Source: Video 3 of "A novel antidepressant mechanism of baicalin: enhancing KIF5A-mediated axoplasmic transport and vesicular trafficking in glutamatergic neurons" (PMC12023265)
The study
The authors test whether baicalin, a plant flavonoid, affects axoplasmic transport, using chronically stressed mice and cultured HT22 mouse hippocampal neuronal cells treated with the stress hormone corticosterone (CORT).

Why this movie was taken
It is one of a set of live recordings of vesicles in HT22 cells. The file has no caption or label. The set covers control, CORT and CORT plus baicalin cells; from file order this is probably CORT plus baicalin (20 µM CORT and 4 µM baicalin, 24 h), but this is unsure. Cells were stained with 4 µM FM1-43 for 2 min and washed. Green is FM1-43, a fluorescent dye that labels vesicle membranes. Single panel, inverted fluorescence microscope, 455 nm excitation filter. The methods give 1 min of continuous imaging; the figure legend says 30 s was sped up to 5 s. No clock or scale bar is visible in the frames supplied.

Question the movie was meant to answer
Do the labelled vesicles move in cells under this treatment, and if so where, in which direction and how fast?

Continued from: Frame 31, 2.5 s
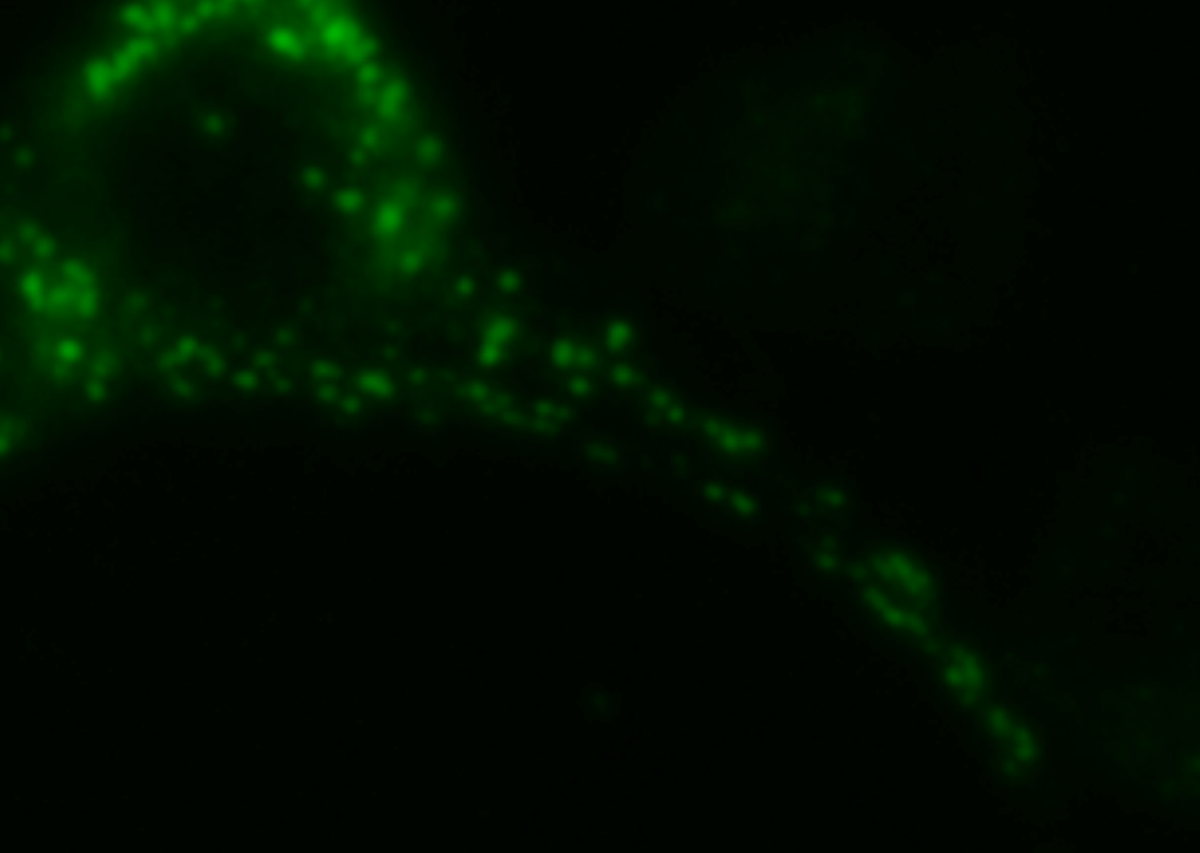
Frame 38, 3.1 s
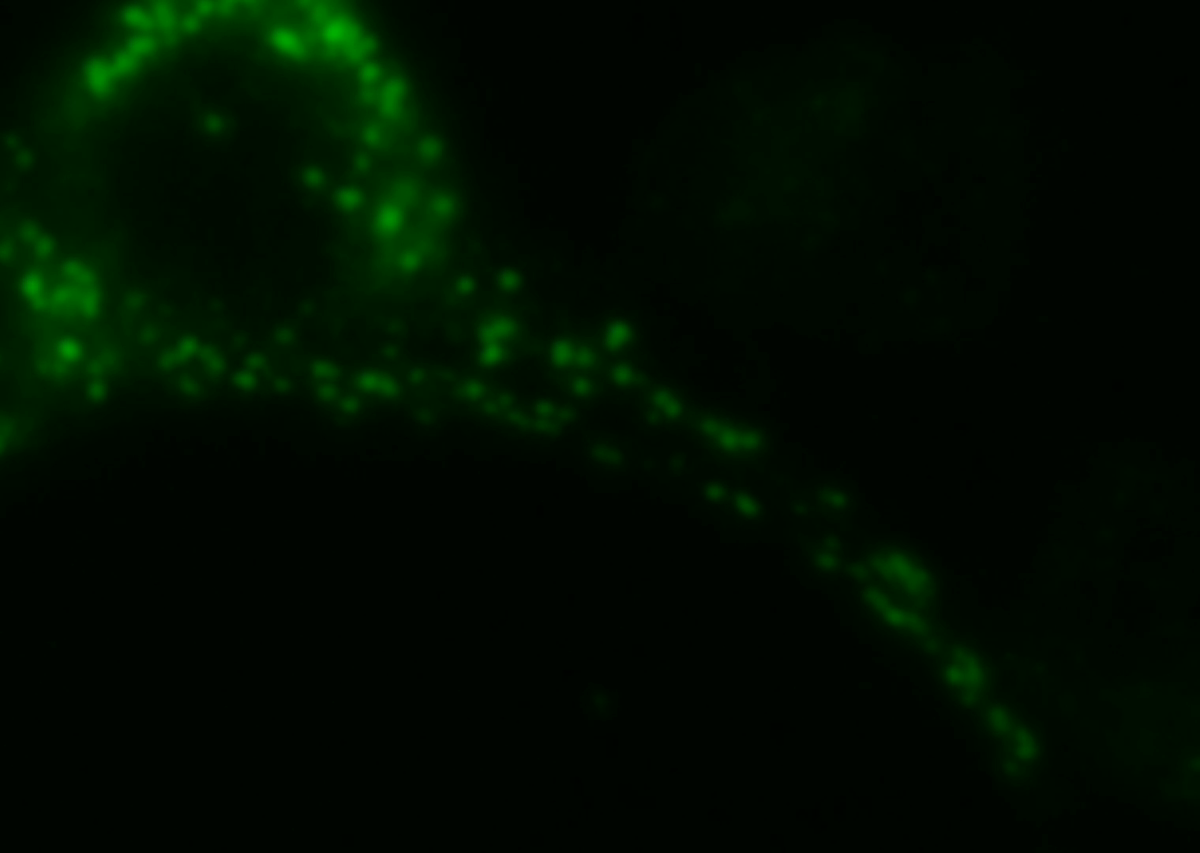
A minority of FM1-43-labelled organelles move again, each over less than about its own width, while most of the pool stays anchored. On the side of the cell body away from the process, a faint organelle closes part of the gap to a neighbour that barely moves, so this is local transport or tethered motion and not drift. Near the base of the process, members of a small cluster rearrange. Along the lower edge one organelle edges toward the cell body, while a faint one a little farther out shifts slightly outward.

The clearest displacement appears only at the end, after near-stillness, which again fits repeated exposures as well as brief motor steps between pauses. Mixed directions suggest short kinesin- or dynein-driven steps, or wobble on tethers, with no net flow. The isolated punctum at the base of the process still does not resume its outward step, which weakens the case for a sustained run. None of this reveals a treatment effect.

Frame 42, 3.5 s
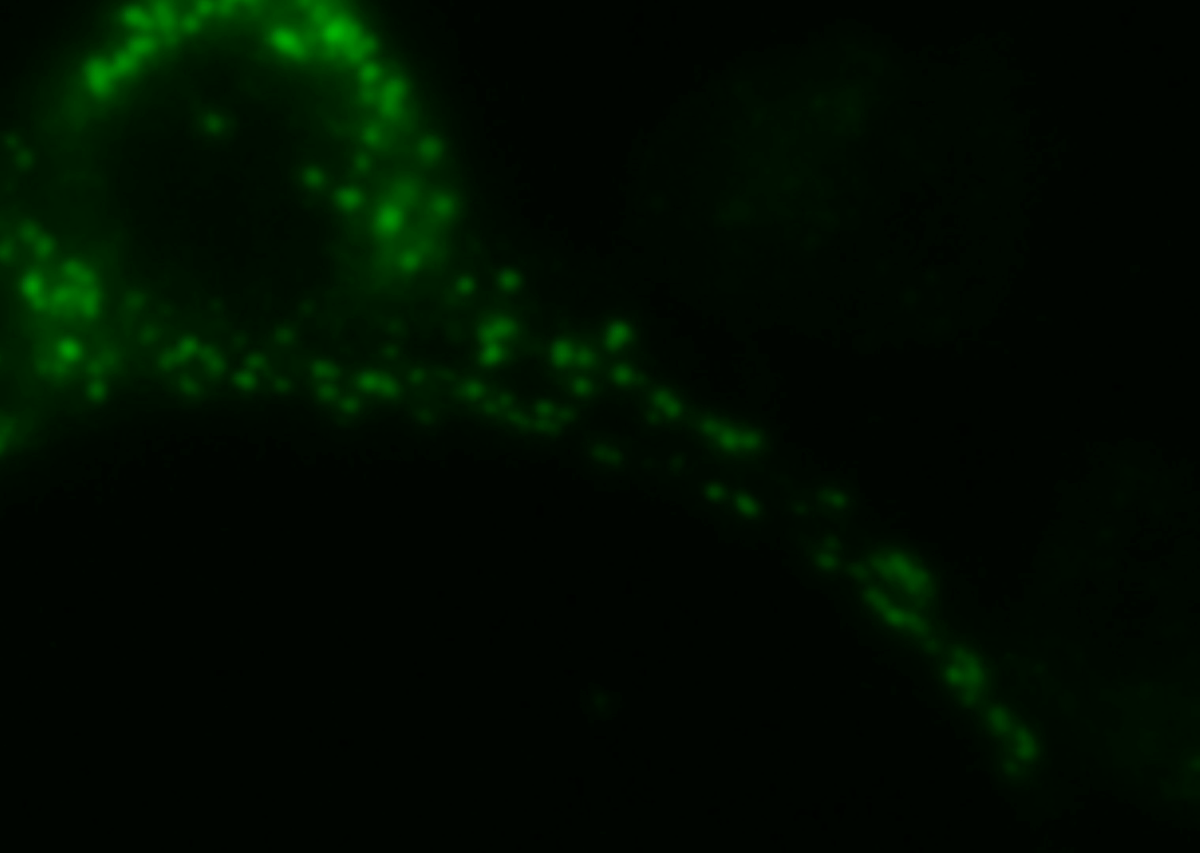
The FM1-43-labelled organelles did not visibly change. The faint organelle on the side of the cell body away from the process keeps the place it reached in the last movement, as do the cluster at the base of the process and the organelles along the lower edge, with no onward run, return or loss of dye.

Scattered organelles have again shifted and then all become still together. Motors on separate cargoes have no obvious reason to stop in step, so playback is most likely holding one camera exposure, with little or no cell time passing here. The small displacements are then better read as net movement between exposures than as sudden motor steps: a slow continuous creep, or a run with a reversal, could look the same. The stillness itself therefore says little about anchoring, transport speed or treatment.

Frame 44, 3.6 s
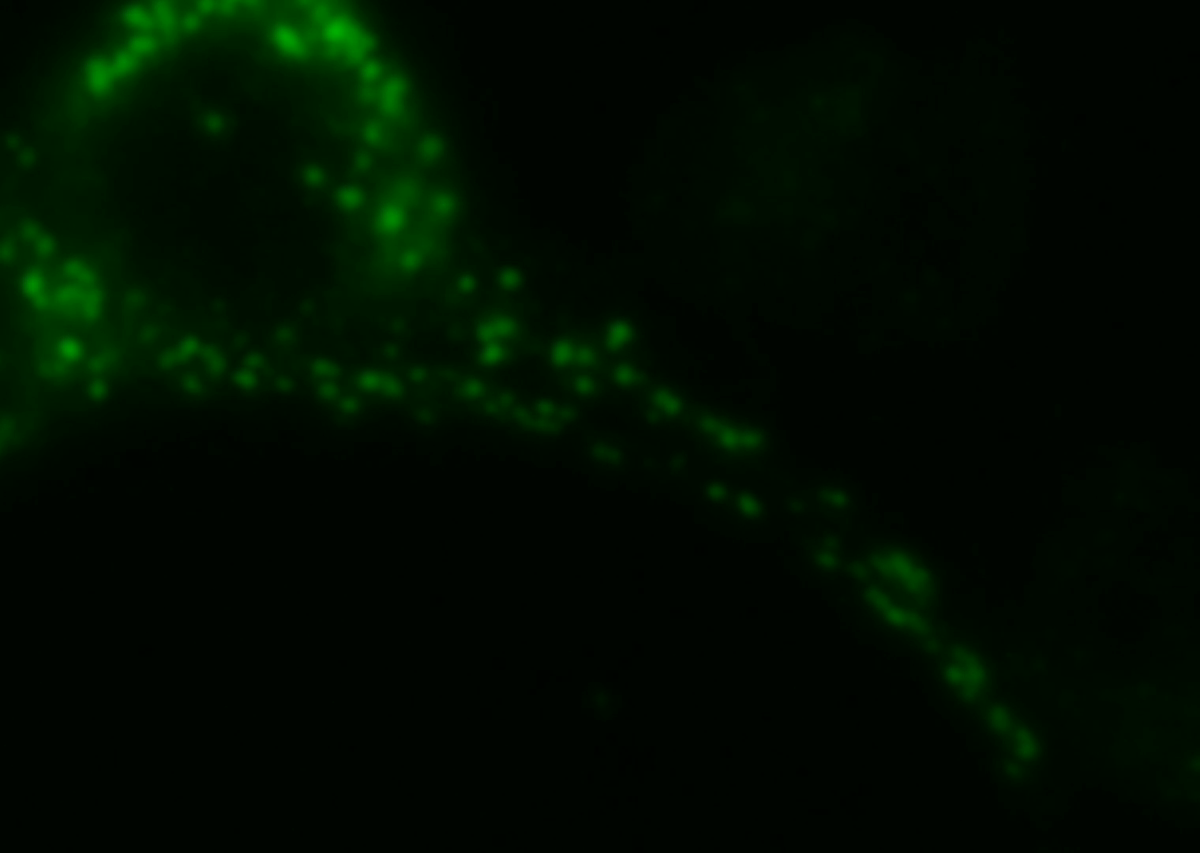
A faint FM1-43-labelled organelle in a sparse stretch of the process, just short of the far clusters, creeps toward the cell body by about a quarter of its width, continuing the inward shifts it has made over several exposures. Most other organelles stay where they were. The nearby pair closer to the cell body moves very slightly outward. Slight drift of the cell could explain a shift that small, but not the faint organelle's opposite movement.

Repeated displacement in one direction makes slow motor pulling more likely than wobble on a tether for this organelle; dynein or kinesin could do it, depending on microtubule polarity. The organelle is dim, probably small or lightly loaded, so it might move more freely than the bright clusters. The shifts again appear together after stillness, as expected if playback advances to a new exposure. They show no net flow or treatment effect.

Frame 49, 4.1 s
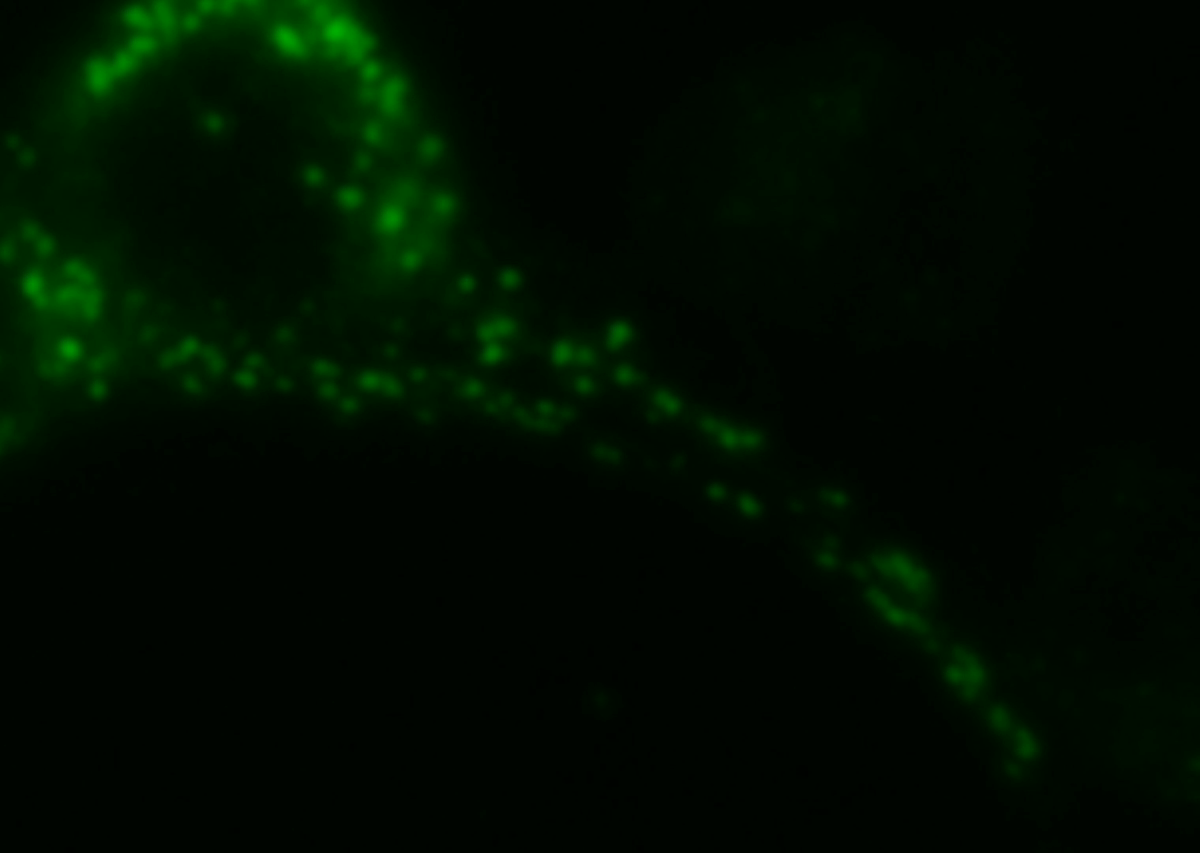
The FM1-43-labelled organelles did not visibly change. The faint one just short of the far clusters keeps the place it reached in its creep toward the cell body, and the organelles around the nucleus and along the lower edge hold their positions and dye. This is another joint stop straight after scattered shifts, so playback is probably holding one exposure again, and the stillness gives no further evidence of tethering.

The shifts have come about half a second of playback apart. If the stated minute of imaging fills this file, each update is about 1 s of cell time, and cargo running steadily at 1 µm/s would advance about 1 µm each time. The bright organelles keep recognisable neighbours and small steps across each update, which still favours pausing, confinement or slow creep for most of this pool. Dim carriers can do more, as the one in the middle of the process did early on. A treatment effect cannot be judged.

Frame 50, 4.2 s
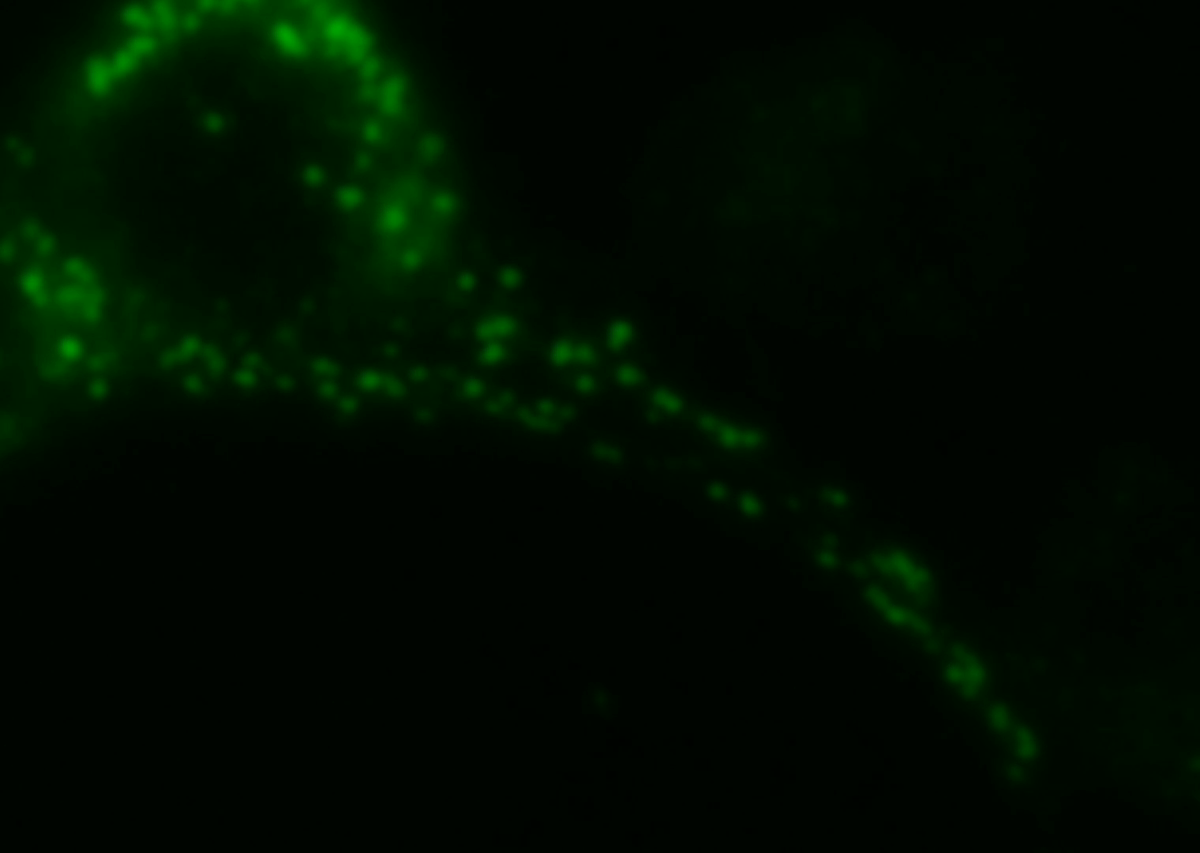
A dim FM1-43-labelled organelle in the sparse middle of the process sets off outward. The single faint spot there, where two dim puncta had met, comes apart within one update: one part stays near the old place and the other lies more than its own width farther along the process, leaving a faint streak of puncta. The two had therefore probably only docked or overlapped, and the outward one may be the same carrier that had come inward, now reversed; their identity cannot be followed while they overlap. Alternating kinesin and dynein pulling on one cargo would explain such a reversal.

Most bright organelles remain in place, with clusters around the nucleus and at the far end of the process keeping their arrangement. In the proximal process, one organelle in the upper row shifts outward by a fraction of its width beside a stationary bright one, and a faint one on the lower edge edges toward the cell body. No net flow or treatment effect is shown.

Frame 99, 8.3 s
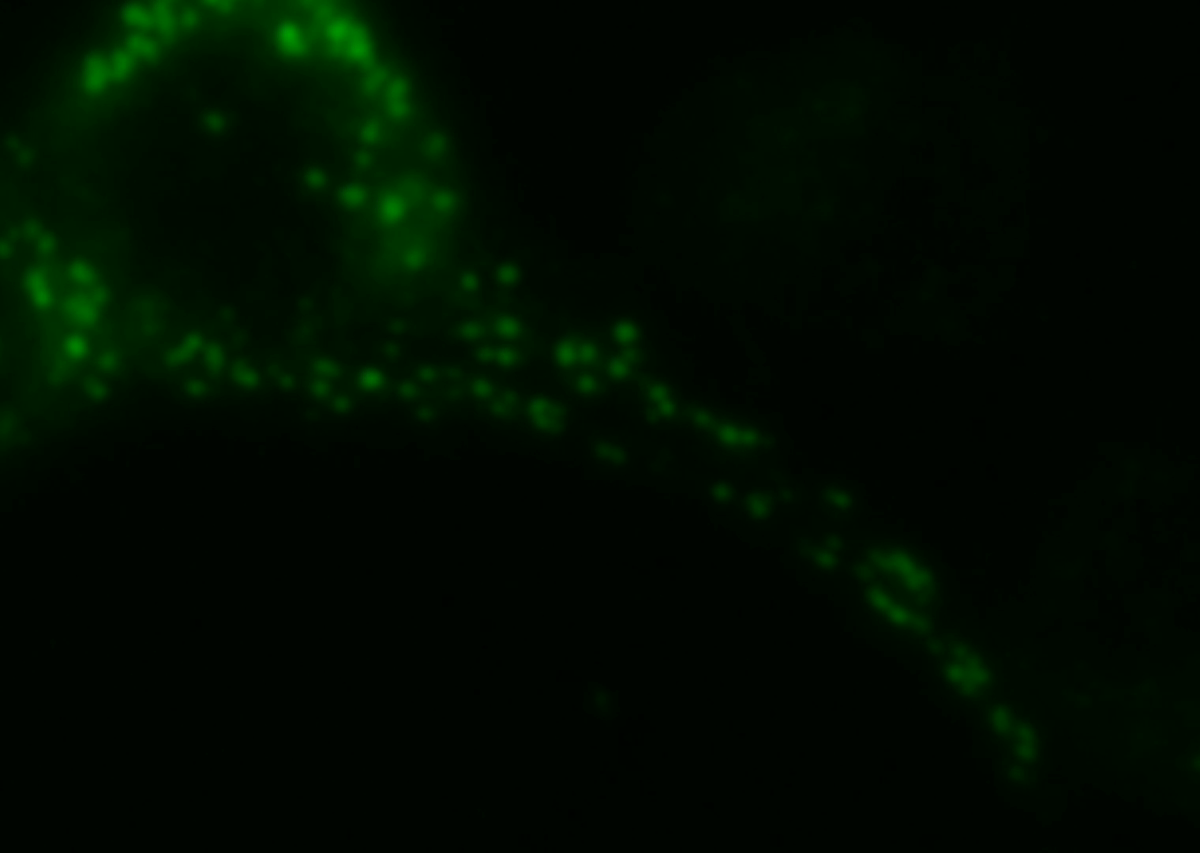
Dim FM1-43-labelled organelles now make directed outward runs through the middle of the process, while the bright ones rearrange slowly. The dim carrier that had just set off travels about three of its own widths and reaches the outer member of the lower-row pair by about 7 s. From about 6.6 s another dim one leaves the far side of that member and covers about three widths in 1.6 s, nearing the group just before the far clusters; it may be the same carrier continuing. Such sustained, one-way travel is most likely motor-driven.

At the base of the process a compact bright cluster divides, and one product creeps nearly its own width toward the cell body. Beneath the nucleus, an organelle parts from a bright, nearly stationary one toward the process, and the lower-row pair edges outward. Movement thus goes both ways.

The label around the nucleus has faded smoothly by about a quarter since the start, and that in the process similarly, more likely by photobleaching than by release. Treatment effects need the control cells.

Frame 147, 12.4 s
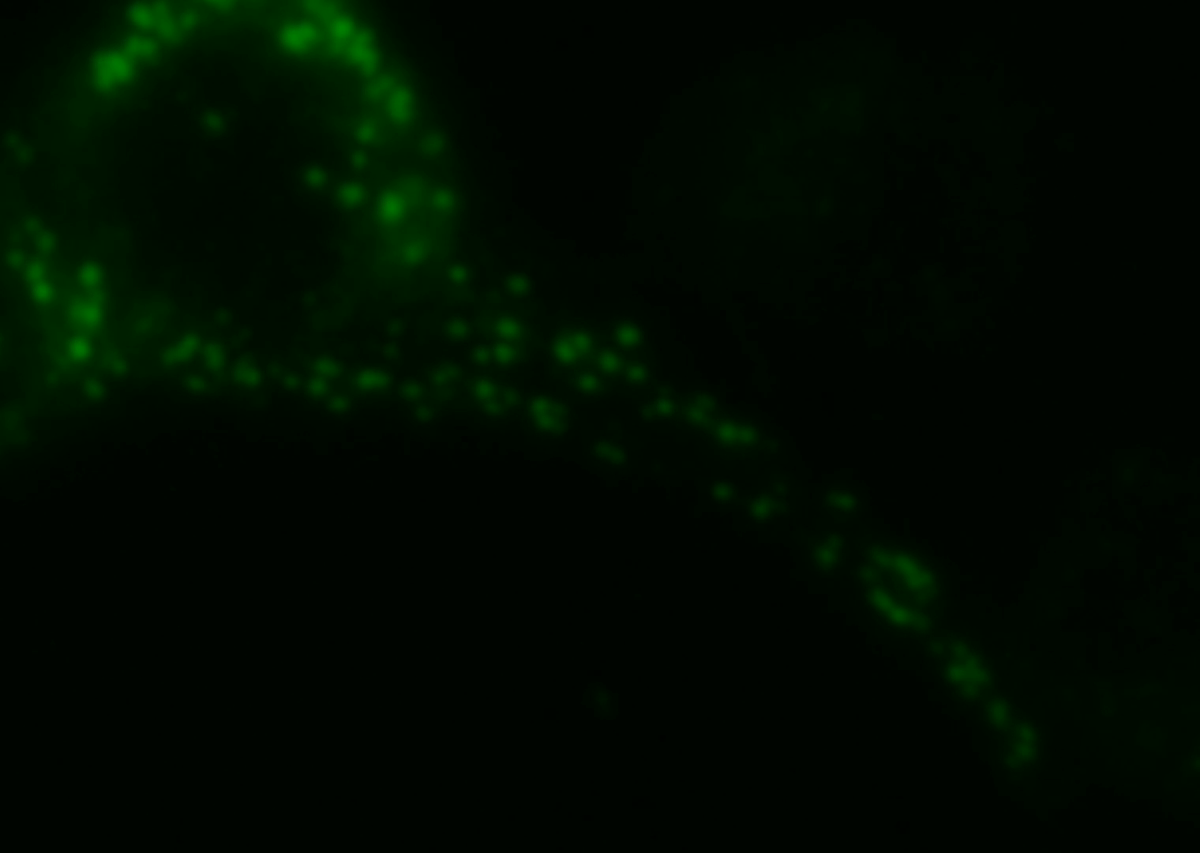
Two FM1-43-labelled organelles pass each other in the upper row of the proximal process, in the clearest transport so far. A fainter one leaves a bright punctum near the base of the row and runs outward by about five to six of its own widths over the interval, advancing at almost every exposure. A brighter one just ahead of it moves inward by about two widths; they meet at about 9.5 s, overlap briefly and separate in opposite directions. Drift or bulk flow of cytoplasm cannot carry neighbours in one narrow strip both ways, so motors are the likely cause, either opposing motors on parallel tracks or mixed microtubule polarity.

At the base of the process, the inner of two neighbours begins to creep toward the cell body while the outer one moves outward by about its own width. The organelle that had split from the basal cluster continues inward by nearly its width. The far cluster keeps its arrangement.

A sixfold speed-up would put this moment past 70 s, beyond the stated 1 min of imaging, so it probably does not apply. No treatment effect can be inferred.

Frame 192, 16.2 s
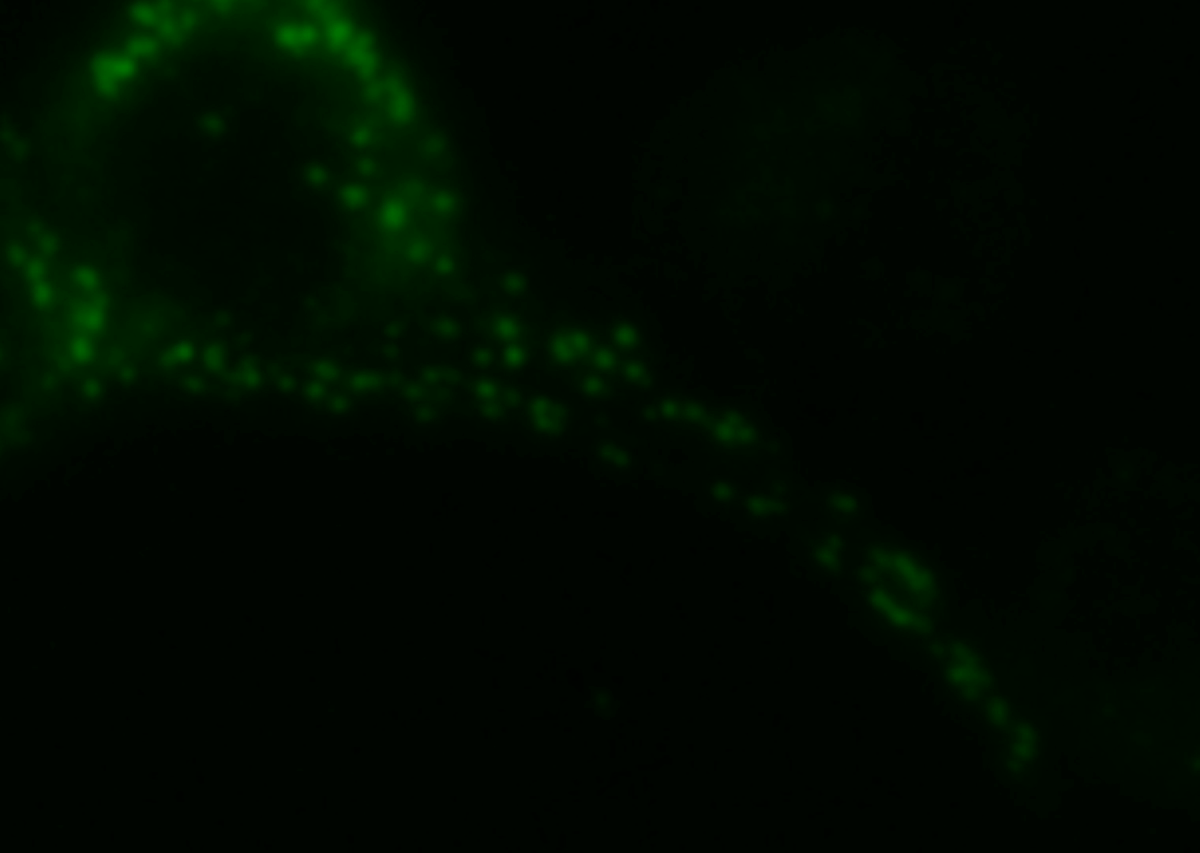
The FM1-43-labelled organelle that was running outward in the upper row of the proximal process goes on for about two more widths and stops beside a bright pair farther out by about 14.8 s. Its whole path from the bright punctum it left is about eight of its own widths, the longest visible run, and ends where other organelles are already gathered, perhaps by docking or crowding.

At the base of the process the inner of the two separating neighbours keeps creeping toward the cell body, by about its own width, and ends beside the perinuclear group. Holding the same direction over two successive intervals, it is more likely pulled by motors than wobbling. Its former partner stops going outward and slips slightly back. A faint organelle nearby, the one that split from the basal cluster, also continues inward.

Outward and inward transport therefore coexist within the same stretch, though which motor drives each is unknown because microtubule polarity is not shown. The far cluster barely changes, and no treatment effect can be judged.

